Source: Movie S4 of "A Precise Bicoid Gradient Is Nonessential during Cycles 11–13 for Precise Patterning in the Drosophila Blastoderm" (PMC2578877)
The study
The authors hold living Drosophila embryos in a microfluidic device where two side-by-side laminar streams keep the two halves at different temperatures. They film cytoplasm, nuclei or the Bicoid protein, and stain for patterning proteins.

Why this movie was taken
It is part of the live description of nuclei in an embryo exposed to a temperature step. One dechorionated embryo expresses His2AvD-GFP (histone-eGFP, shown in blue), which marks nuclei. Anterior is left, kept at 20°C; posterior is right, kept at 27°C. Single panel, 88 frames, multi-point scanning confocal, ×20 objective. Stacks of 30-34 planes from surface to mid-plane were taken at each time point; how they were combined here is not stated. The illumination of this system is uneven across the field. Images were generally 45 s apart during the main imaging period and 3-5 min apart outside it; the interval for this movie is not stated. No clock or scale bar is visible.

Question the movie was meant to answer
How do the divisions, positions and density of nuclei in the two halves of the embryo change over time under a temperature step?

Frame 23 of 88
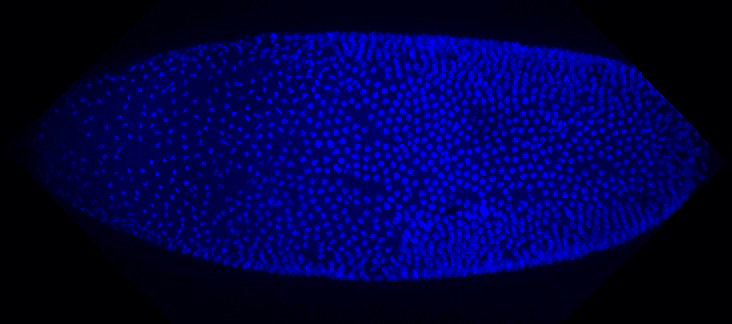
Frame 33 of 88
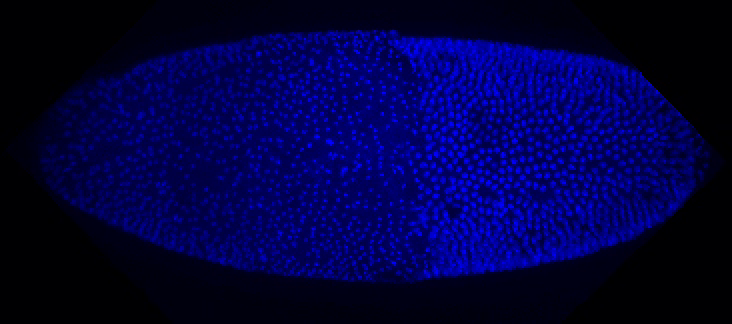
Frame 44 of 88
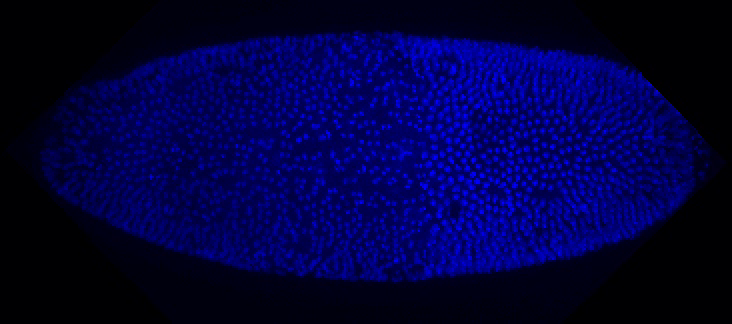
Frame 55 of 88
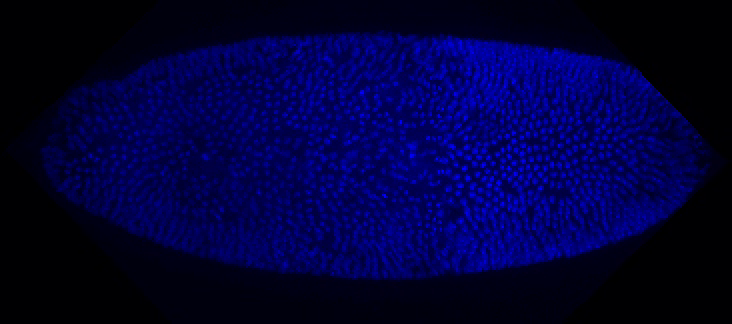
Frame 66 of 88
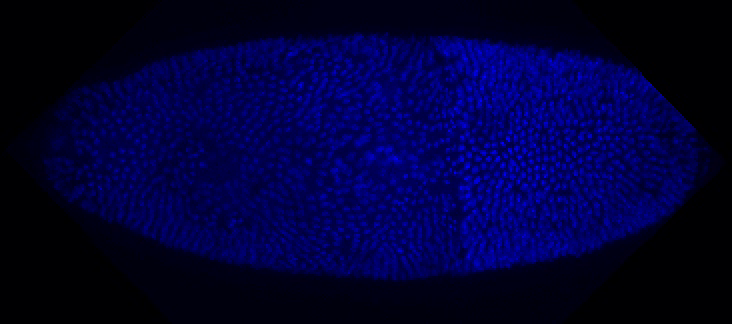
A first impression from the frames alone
The nuclear layer slides posteriorly in two episodes and does not spring back. Boundary nuclei move from about 51% to 63% of egg length in two slides separated by a pause, while the egg outline stays put; my earlier notes measured this. The first slide starts as cool nuclei condense, before midembryo divides, and the second comes after the cool division, so nuclear doubling cannot be the only driver. In normal embryos post-mitotic nuclear movements are known to be partly reversed, whereas this displacement largely persists. Inference: a lasting imbalance of cortical tension or flow between halves at different cycle phases. If patterning nuclei are carried by over a tenth of egg length, fates read before and after the slide could differ in position.

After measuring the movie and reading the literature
Fly nuclei slide backward and mostly stay
In one fly embryo kept cool in front and warm behind, nuclei near the middle slide about 12% of the egg's length toward the warm end in two steps, the first starting before the cool half divides; the warm side stays squeezed to the end of the movie, while the front nuclei move back and forth in the same order as in a uniformly heated embryo.

What could not be tested comes first. Only one embryo shows the lasting shift, no cytoskeletal or yolk marker was filmed, and the other temperature-step movies end during oscillation. The cause is therefore inferred.

The movement itself is real. Nuclei near mid-egg go from 51.4% to 63.3% of egg length between frames 14 and 66 (10 nuclei linked throughout), with similar optical-flow values. A fixed dark spot hardly moves while nuclei pass it. Only 1.2-1.6% of egg length is recovered by the last frame. Three warm segments shorten to 0.69-0.73 of their length in 9 of 9 rows each and stay short. In the uniform control S2, middle nuclei stay within 2.3%.

Two parts of the observation need narrowing. The pause is only a slowdown. And recoil is missing only from the boundary backward: anterior nuclei slide back, run forward, and slide back again.

The first slide begins before division. At 122 of 122 tracked points in the cool region it precedes the local turn to fast forward flow, a proxy for division, by a median of 11 frames. It also runs from sparse into dense nuclei. The source paper's crowding-after-division account therefore cannot start it. But one result cuts against a simple push: before division only the anterior cool segments lengthen clearly, while most stretch in the middle comes with division. Pulling by the warm cortex remains possible. The paper's fixed embryo with compressed actin on the dense side (Fig. S7) fits either.

The sequence is a known kind. The uniform control shows the same three phases in its anterior half: away from the pole before division, toward it at division, then back. Normal embryos elsewhere show displacement after metaphase onset and again after anaphase (PMC3813724) and a partial return after division (PMC8641897). I read slide 2 mainly as that return stroke, though gastrulation, placed near frame 40 by the S4 legend, may contribute.

What is left as new is small: when only one half divides, the motion is large, one-sided and not undone within the movie, plausibly because only that half gained nuclei. The source paper already plots this embryo (Fig. S4A) but its text read here discusses only the one-sided division. A shift of fates is not supported: Eve stripes were normal in comparable embryos (Fig. 4), though this one was not stained.

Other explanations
(a) Post-division crowding, the paper's account. Against, for slide 1's start: it precedes local division at 122 of 122 points and runs up the density gradient. For: much of the mid-cool stretch by f32 does accompany division, and doubling can explain persistence. As the starter of slide 1 about 7%; as a contributor to the final shift likely. (b) The warm interphase cortex actively contracts and pulls. Fits warm shortening equally well, and fits the weak early stretch of the middle cool segments. Fig. S7D-E shows actin highly compressed on the dense side of the boundary in one fixed reversed-step embryo, which fits either compression or contraction. Against: onset begins anteriorly and sweeps back. About 20%. (c) Slide 2 is partly gastrulation: the S4 legend puts gastrulation about 10 min after the ~200 min division, about f40, and slide 2 starts at about f43. Against: no clear furrow at f44-54. About 25-30% for a contribution. (d) Drift, refocus or device motion: excluded by the fixed spot and graded displacement, <2%. (e) Photodamage: may disorder the cool middle, does not explain direction or timing.

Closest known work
PMC2578877 (source, opened): plots this embryo's slides in Fig. S4A; explains posterior movement by post-division crowding. PMC3813724 (opened in passages): the nearest independent result. In normal embryos nuclei move collectively along the long axis after metaphase onset and again after anaphase onset, to new equilibrium positions; same kind as slide 1, differs in no temperature step and no half-embryo that skips division. PMC8641897 (opened in passages): run to the poles after division, then partial return with incomplete recovery; unequal pole timing shifts the node. Same kind as the anterior run and slide 2; both halves divide. It cites Lv et al. 2020 (yo-yo), not read. PMC6499673 is not in the open collection. Left as new: only the size and lasting one-sided compression when one half skips the division, n=1.

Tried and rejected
Drift, splice and refocus: rejected; mean intensity falls 112→76. Interval: the S4A axis (~66 min) fits 88 frames at 45 s (inference). My earlier statement that the cool half stretches 16% 'before dividing' was too strong: it used f14-26, which overlaps division; by f22 only anterior segments had lengthened. S3 flow underestimates the excursion in Fig. 2D-F and is unreliable before about f20, so used only for pattern. S5 flow is unreliable: cumulative range 7.8-26.8 px with net drift at dim x=240 that the kymograph does not clearly support; I do not count it for or against. Late peak counts (f74-88) drop for lack of resolution and contradict a lasting density rise if taken at face value; the compression claim rests on tracked lengths instead. The turn-to-anterior proxy is a movement signal, not a direct anaphase score. S2 frame intervals may not be constant, so only phase order is compared. No open paper found in eight literature searches on a lasting shift in a half-dividing embryo.

